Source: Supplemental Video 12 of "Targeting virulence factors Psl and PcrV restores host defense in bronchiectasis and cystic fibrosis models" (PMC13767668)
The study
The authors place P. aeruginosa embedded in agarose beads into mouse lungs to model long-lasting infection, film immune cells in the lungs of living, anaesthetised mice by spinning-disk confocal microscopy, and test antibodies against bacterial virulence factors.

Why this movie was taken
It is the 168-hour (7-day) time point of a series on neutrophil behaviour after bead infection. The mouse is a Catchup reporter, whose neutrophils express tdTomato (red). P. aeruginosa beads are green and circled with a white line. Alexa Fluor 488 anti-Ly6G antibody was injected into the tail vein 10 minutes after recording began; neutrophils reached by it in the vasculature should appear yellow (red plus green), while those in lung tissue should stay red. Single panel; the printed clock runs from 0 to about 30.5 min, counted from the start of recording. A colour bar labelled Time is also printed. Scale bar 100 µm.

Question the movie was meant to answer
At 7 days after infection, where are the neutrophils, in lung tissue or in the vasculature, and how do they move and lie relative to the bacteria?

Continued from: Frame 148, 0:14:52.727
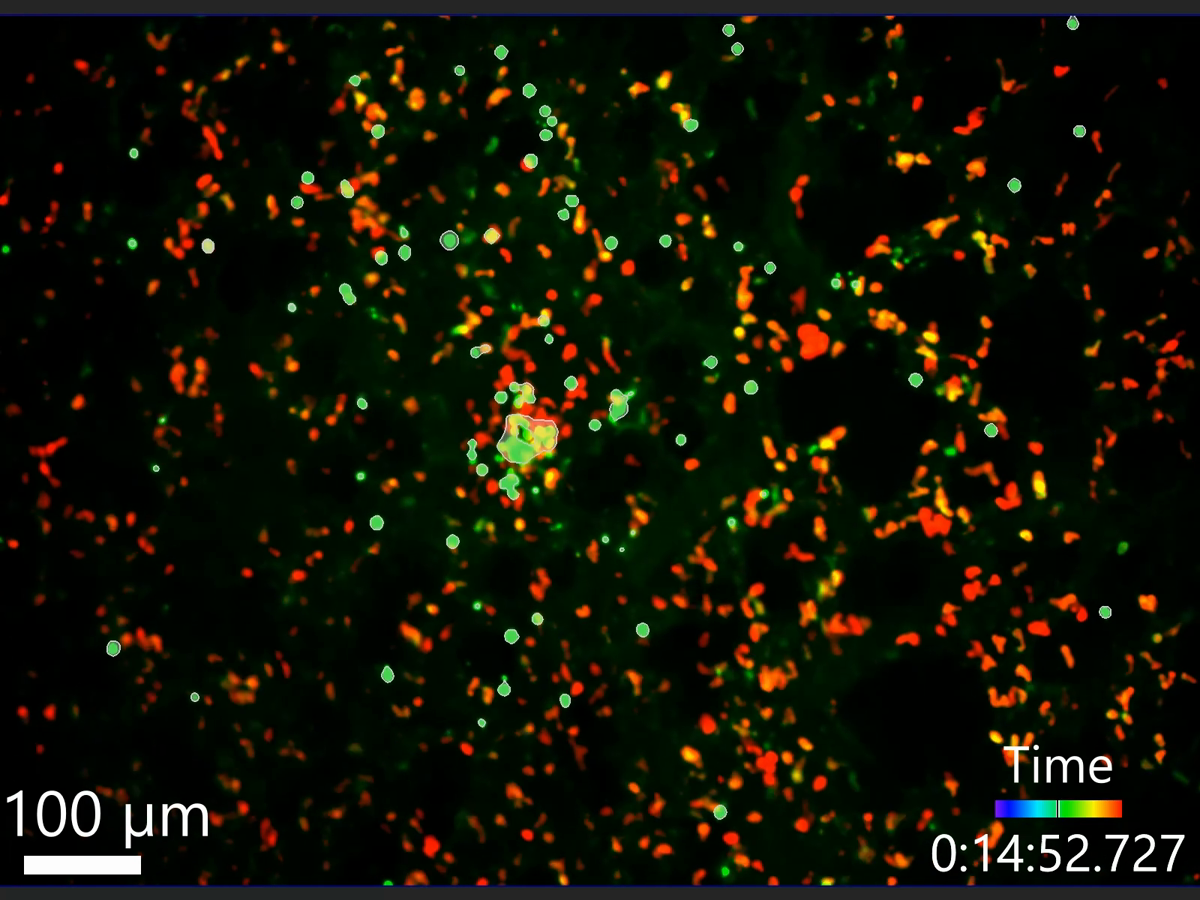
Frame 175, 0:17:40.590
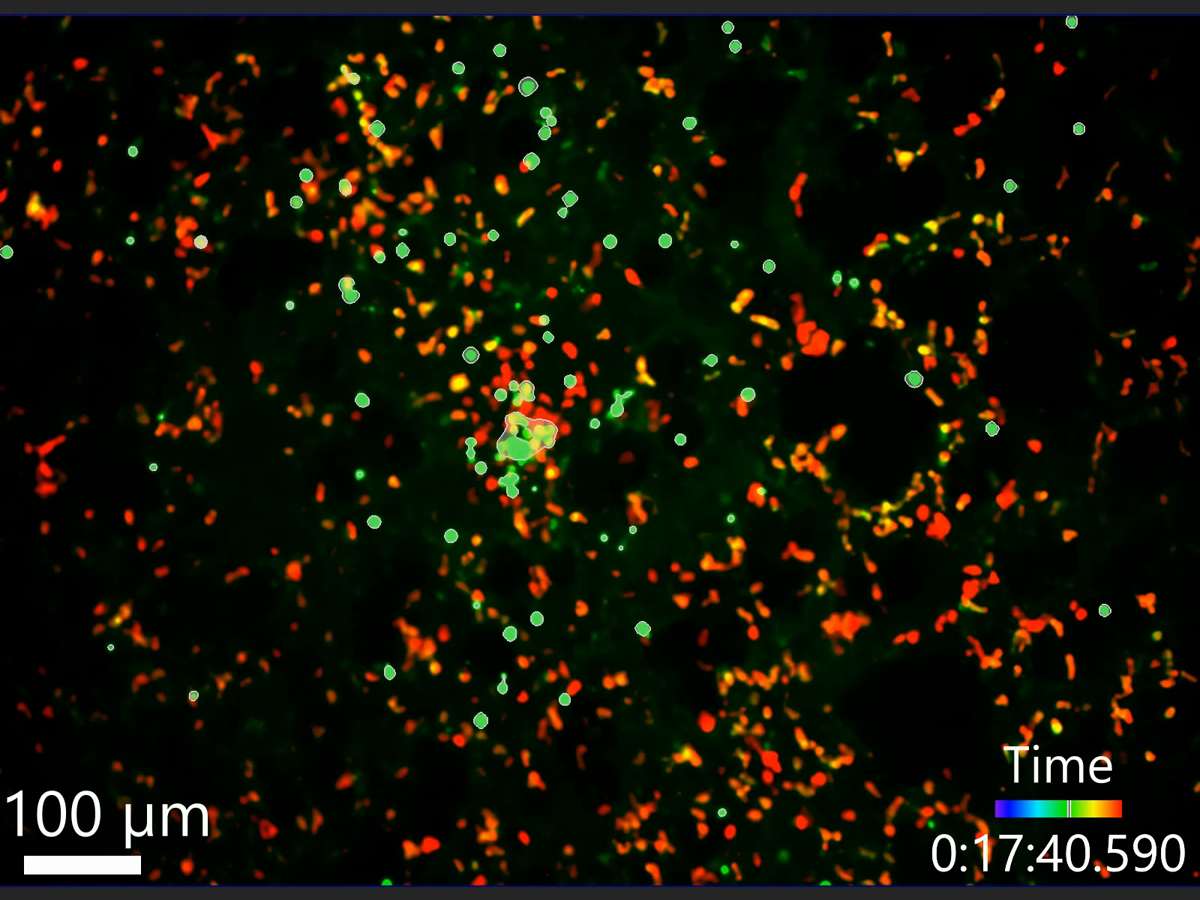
The neutrophils now separate into a moving, blood-accessible population and a retained one that antibody has barely reached. Mixed Ly6G–tdTomato cells keep changing places in the septa, and by 17:40 they form beaded chains along the borders of the two upper airspaces, as expected of cells lined up in capillaries. Their labelling no longer rises clearly, so binding may be nearing a plateau.

Meanwhile, rounded neutrophils packed just above and beside the main cluster stay tdTomato-dominated, and so do the compact airspace-edge group and an elongated cell bordering the upper airspace. More than six minutes after antibody arrival, slow binding explains this less well. These cells are probably in tissue or airspace, although blocked vessels could also exclude antibody. The collar rearranges slightly without clear growth.

At 16:16–16:47, elongated double-positive shapes beside a small focus are briefly outlined as bacteria, then the outline shrinks back. These may be antibody-labelled neutrophils, so new double signal at outlined foci no longer shows uptake.

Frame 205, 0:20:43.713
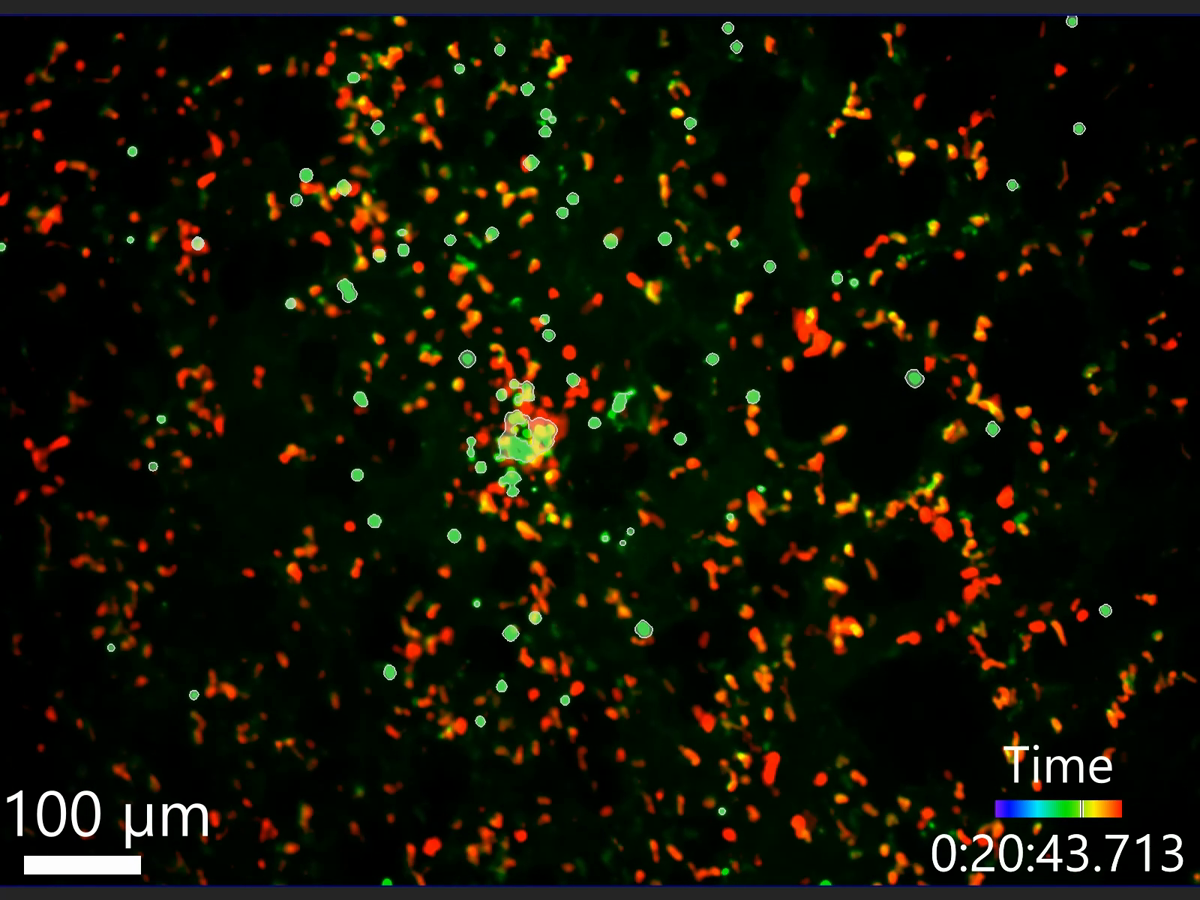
The lung now holds two neutrophil populations, and nearly ten minutes after antibody arrival they have not visibly merged, but the vascular one is shrinking. Ly6G-labelled cells still exchange places in the septa: the beaded chain around the lower of the two upper airspaces opens up, and cells gather along its lower edge by 20:43. Their mixed signal shows no clear further rise, which supports a plateau in binding. Since just before antibody arrival, tdTomato area across the lung has fallen by about a quarter. Cells held in place keep their brightness, so this is mainly fewer cells in view, not bleaching.

Many collar neutrophils stay tdTomato-dominated, as do the elongated cell bordering the upper airspace and the core of the arc, so tissue or airspace residence remains the likeliest reading. Labelled cells appear just beyond the collar's upper edge at 18:11 and overlap it at 19:42, but neither group remains 30 seconds later. Perfused capillaries therefore probably run close to the retained cells, in the same plane or at another depth, making poor perfusion of the whole area less likely.

The compact airspace-edge group gains a mixed-signal spot by 20:43, perhaps a labelled cell passing over it. The unlabelled part of the collar keeps its area, so recruitment and loss may be balanced there, or both slow.

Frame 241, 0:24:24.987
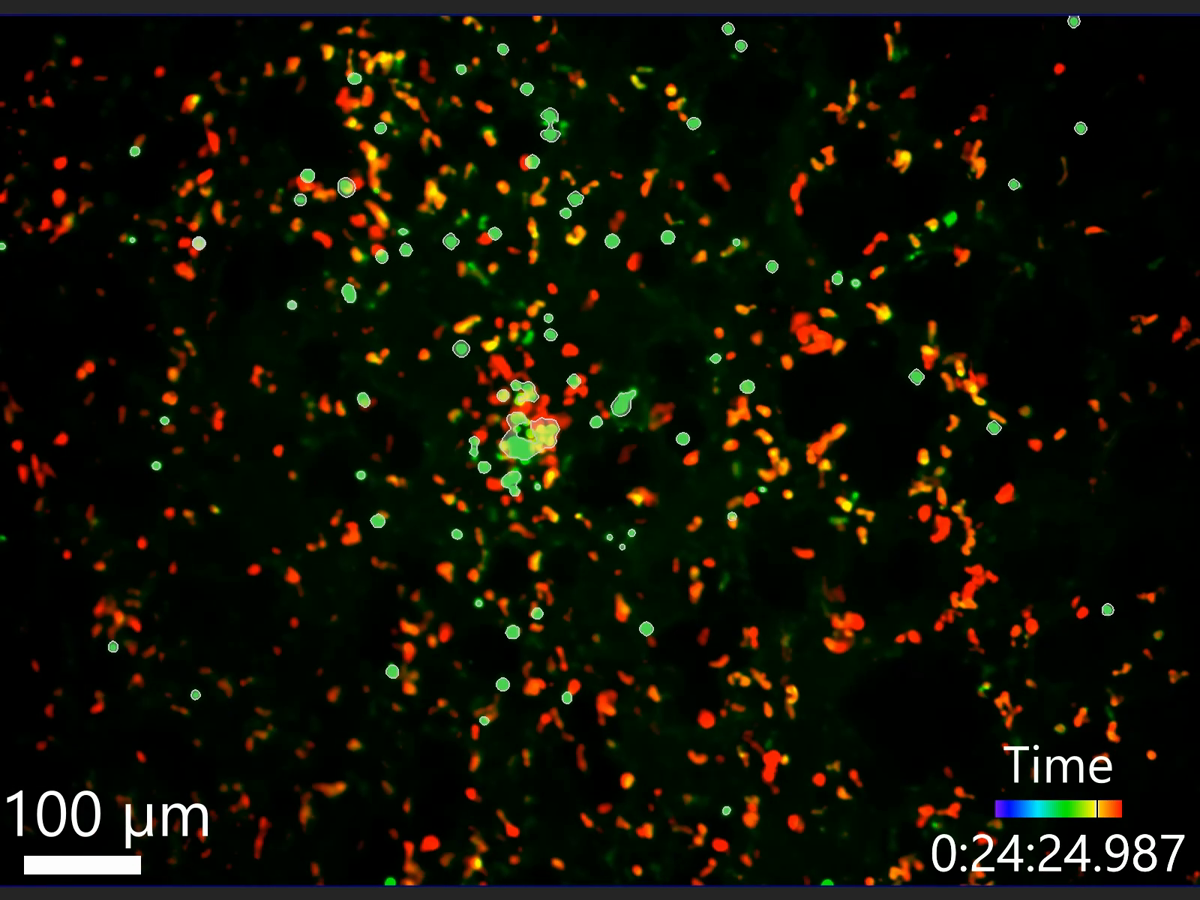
The two neutrophil populations stay distinct for nearly four more minutes, with Ly6G-labelled cells still moving around the retained ones and becoming fewer. Labelled cells leave the lower edge of the large airspace and crowd along its near side by 22:30, then loosen into separate cells by 24:24, as expected of traffic through septal capillaries. Others gather just above the collar around 22:30-23:46, then thin, again placing perfused vessels close to the infection. Away from the cluster, labelled area is now about a quarter below its level at 15-16 minutes, whereas unlabelled area has dropped by only about a tenth. The loss is therefore mostly vascular. Most cells against the bacteria remain tdTomato-dominated, and the collar does not grow.

The compact airspace-edge group loses its mixed spot by 21:21, supporting a passing labelled cell rather than antibody reaching the group. At a small focus well above the cluster, a tdTomato-dominated neutrophil lies alongside, as it has since the first image, suggesting sustained contact, though depth overlap remains possible.

An elongated outlined focus beside the main cluster broadens, within a patch that lacks tdTomato. Antibody-coated debris could contribute, so this is not evidence of bacterial growth.

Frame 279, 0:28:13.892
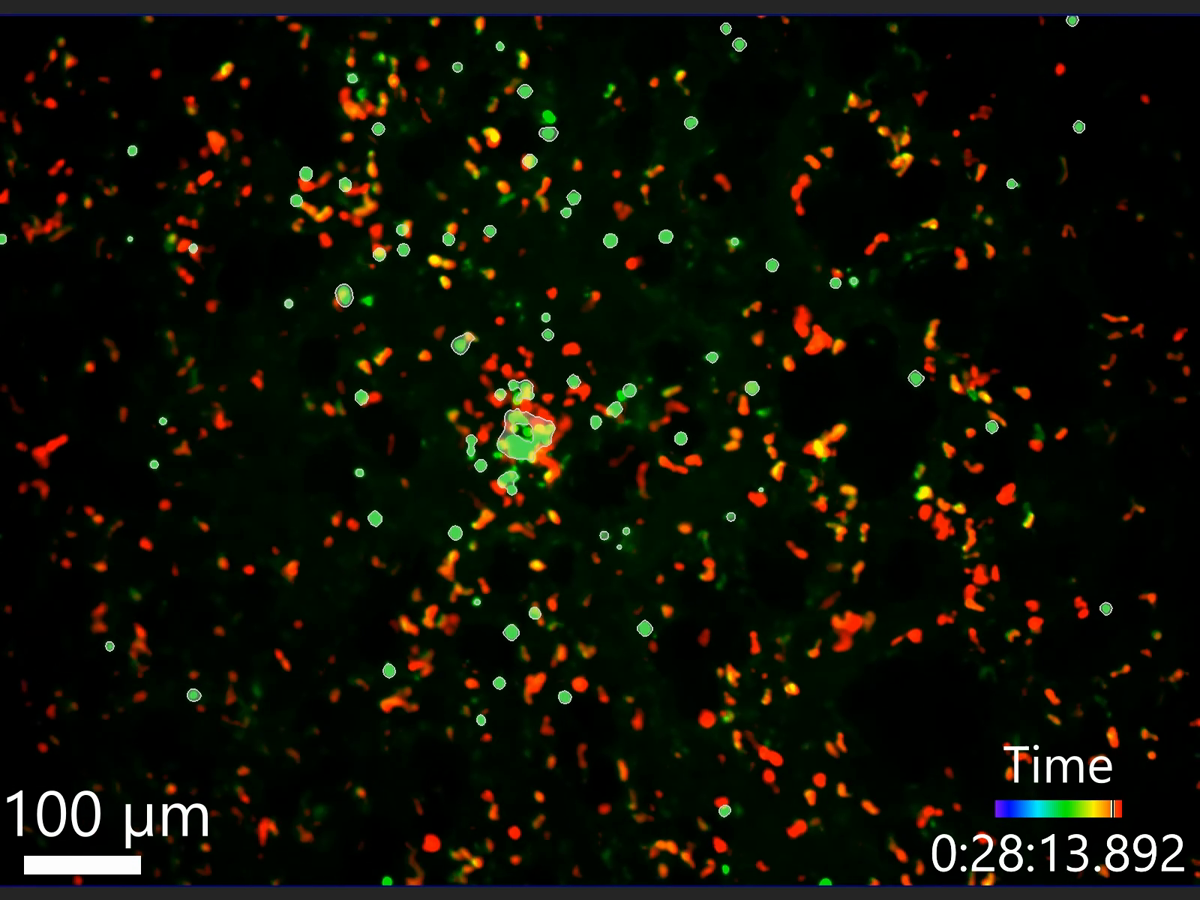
About 17 minutes after antibody reached the lung, blood-accessible neutrophils still turn over, in falling numbers, while the retained cells stay in place and largely unlabelled. Mixed Ly6G–tdTomato cells just above the collar remain at 24:55, then thin out, leaving mainly tdTomato-dominated cells against the bacteria. Labelled cells also thin on the near side of the large airspace by 28:13, while others line the far border of the upper airspace, as expected of shifting capillary occupancy.

The collar rearranges without net growth, and the compact airspace-edge group and the elongated cell by the upper airspace hold their places. Such lasting exclusion of antibody beside perfused vessels favours tissue or airspace residence, although locally blocked capillaries remain possible. At the main cluster, double signal now covers less of the bacteria, about a fifth less than at 24:24, while the bacterial area is unchanged. Some overlying neutrophils may have left or shifted in depth, or their tdTomato dimmed.

The elongated focus beside the main cluster narrows and ends as two small bodies, further evidence against growth. Two foci to the side and above broaden and gain tdTomato overlap by 28:13, perhaps from neutrophil contact or from labelled cells caught in the outlines.

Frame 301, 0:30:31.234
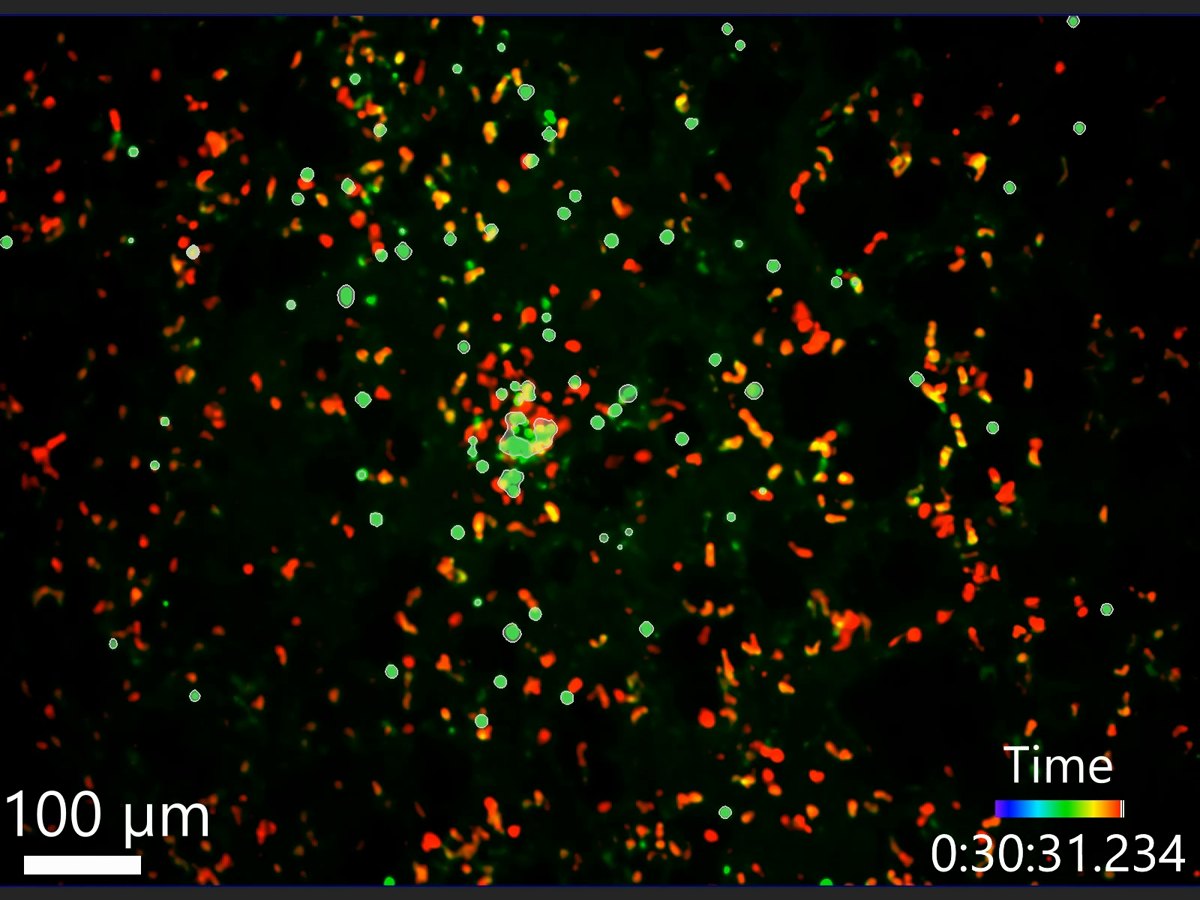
By the end of recording, nearly 20 minutes after antibody reached the lung, the week-old infection still holds a retained neutrophil collar amid a thinner vascular traffic. Mixed Ly6G–tdTomato cells build a beaded chain along the septum on the far side of the large airspace by 29:22, and many remain there at 30:31. Others gather just above the collar, then clear from it by the end, so perfused vessels still seem to run nearby. Away from the cluster, labelled area has fallen about 40% from its level at 15-16 minutes, against about 12% for unlabelled area.

Most collar neutrophils, the compact airspace-edge group, the arc's core and the elongated cell by the upper airspace stay in place and tdTomato-dominated. Tissue or airspace residence remains likeliest, with locally blocked capillaries not excluded. The unlabelled collar keeps its area, but neutrophil overlap with the main cluster is about a third below its starting level while the bacterial area is nearly unchanged. This fits persistent containment without visible clearance.

The two foci that had broadened lose their tdTomato overlap by 28:36, so passing cells explain it better than lasting contact. The neutrophil at the focus well above the cluster stays alongside for the whole recording, strengthening the case for sustained contact there.

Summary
A lung with week-old *Pseudomonas* infection holds two neutrophil populations. One moves through septal capillaries, with about a third of the neutrophil area changing place between images about 10 s apart. These cells repeatedly queued beside the airspaces; one column was dense at 6:29, thinned by about 6:44 and re-formed by 8:15, suggesting narrow or adhesive vessel segments. The other stays put: a collar around the main bacterial cluster, plus single cells and groups across the lung.

Neutrophil area rose about 15% lung-wide by 10:56, and the collar rose with it. Anti-Ly6G arrived by 11:03 as a diffuse haze, including around the cluster, and tdTomato area dropped about 9% in one image. Binding became convincing from about 12:12 to 13:13 and levelled off by about 16-17 minutes. Away from the cluster, labelled area then fell about 40% by the end, while unlabelled area fell about 12% and the unlabelled collar held steady. The bacterial cluster kept its area, though neutrophil overlap with it fell by about a third. This fits containment without visible clearance, although 30 minutes is short for judging either.

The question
Partly answered. At day 7, neutrophils occupy both compartments. From 13:13 onward, antibody-accessible, hence intravascular, neutrophils move through septa. Of 75 sites holding a neutrophil from 13:13 to the end, 59 stayed largely unlabelled, and 34 of those were already held before antibody; tissue or airspace is likeliest. Retained cells are concentrated at the bacteria: within 60 µm of the cluster they make up about half the neutrophil area, against under a fifth farther out. Yet only 9 of the 59 sites lie within 75 µm, so most retained cells are elsewhere. Most isolated foci meet only passing neutrophils. Nine of 60 kept a nearby neutrophil in at least 80% of images before and after antibody, against 9% of random points, so chance explains much of this; one well above the cluster kept the same unlabelled neighbour throughout.

The split is not clean: labelling is graded, many mobile cells label weakly, and blocked capillaries could exclude antibody. Bacteria share the antibody's channel, so neutrophils overlapping them cannot be assigned, and double signal there does not prove uptake. Individual moving cells could not be tracked.

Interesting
1. The vascular pool shrinks after antibody: a 10-minute rise turns into a sudden drop and then a steady loss. Retained cells keep their area and much of their brightness, so bleaching or focus alone is unlikely. Anti-Ly6G increases neutrophil turnover over days (PMC7265525), but whether it acts within minutes is untested here. The paper's 72-hour movie, described without antibody, also loses about half its tdTomato area in 65 minutes, while the 24-hour one does not, so anaesthesia, imaging or haemodynamics could be responsible. The change is certain, the cause of low confidence. Compare isotype, Fab, saline-bolus and no-injection recordings at day 7, counting cells in depth.

2. A compact neutrophil group at the large airspace's edge and the core of the arc between airspaces stay from 0:00 to 30:31, largely unlabelled and away from the main cluster. They may mark tissue retention around hidden bacteria or damage, or plugged capillaries. Persistence is certain, cause is not. Label vessels with dextran, then section and stain bacteria and endothelium.

3. Alexa 488-channel patches without tdTomato grow about fourfold by 14:15. They could be neutrophil fragments, shed vesicles, antibody aggregates or exposure-lag artefacts. Low confidence. Use a far-red anti-Ly6G and isotype control with simultaneous exposure, plus membrane and DNA dyes.

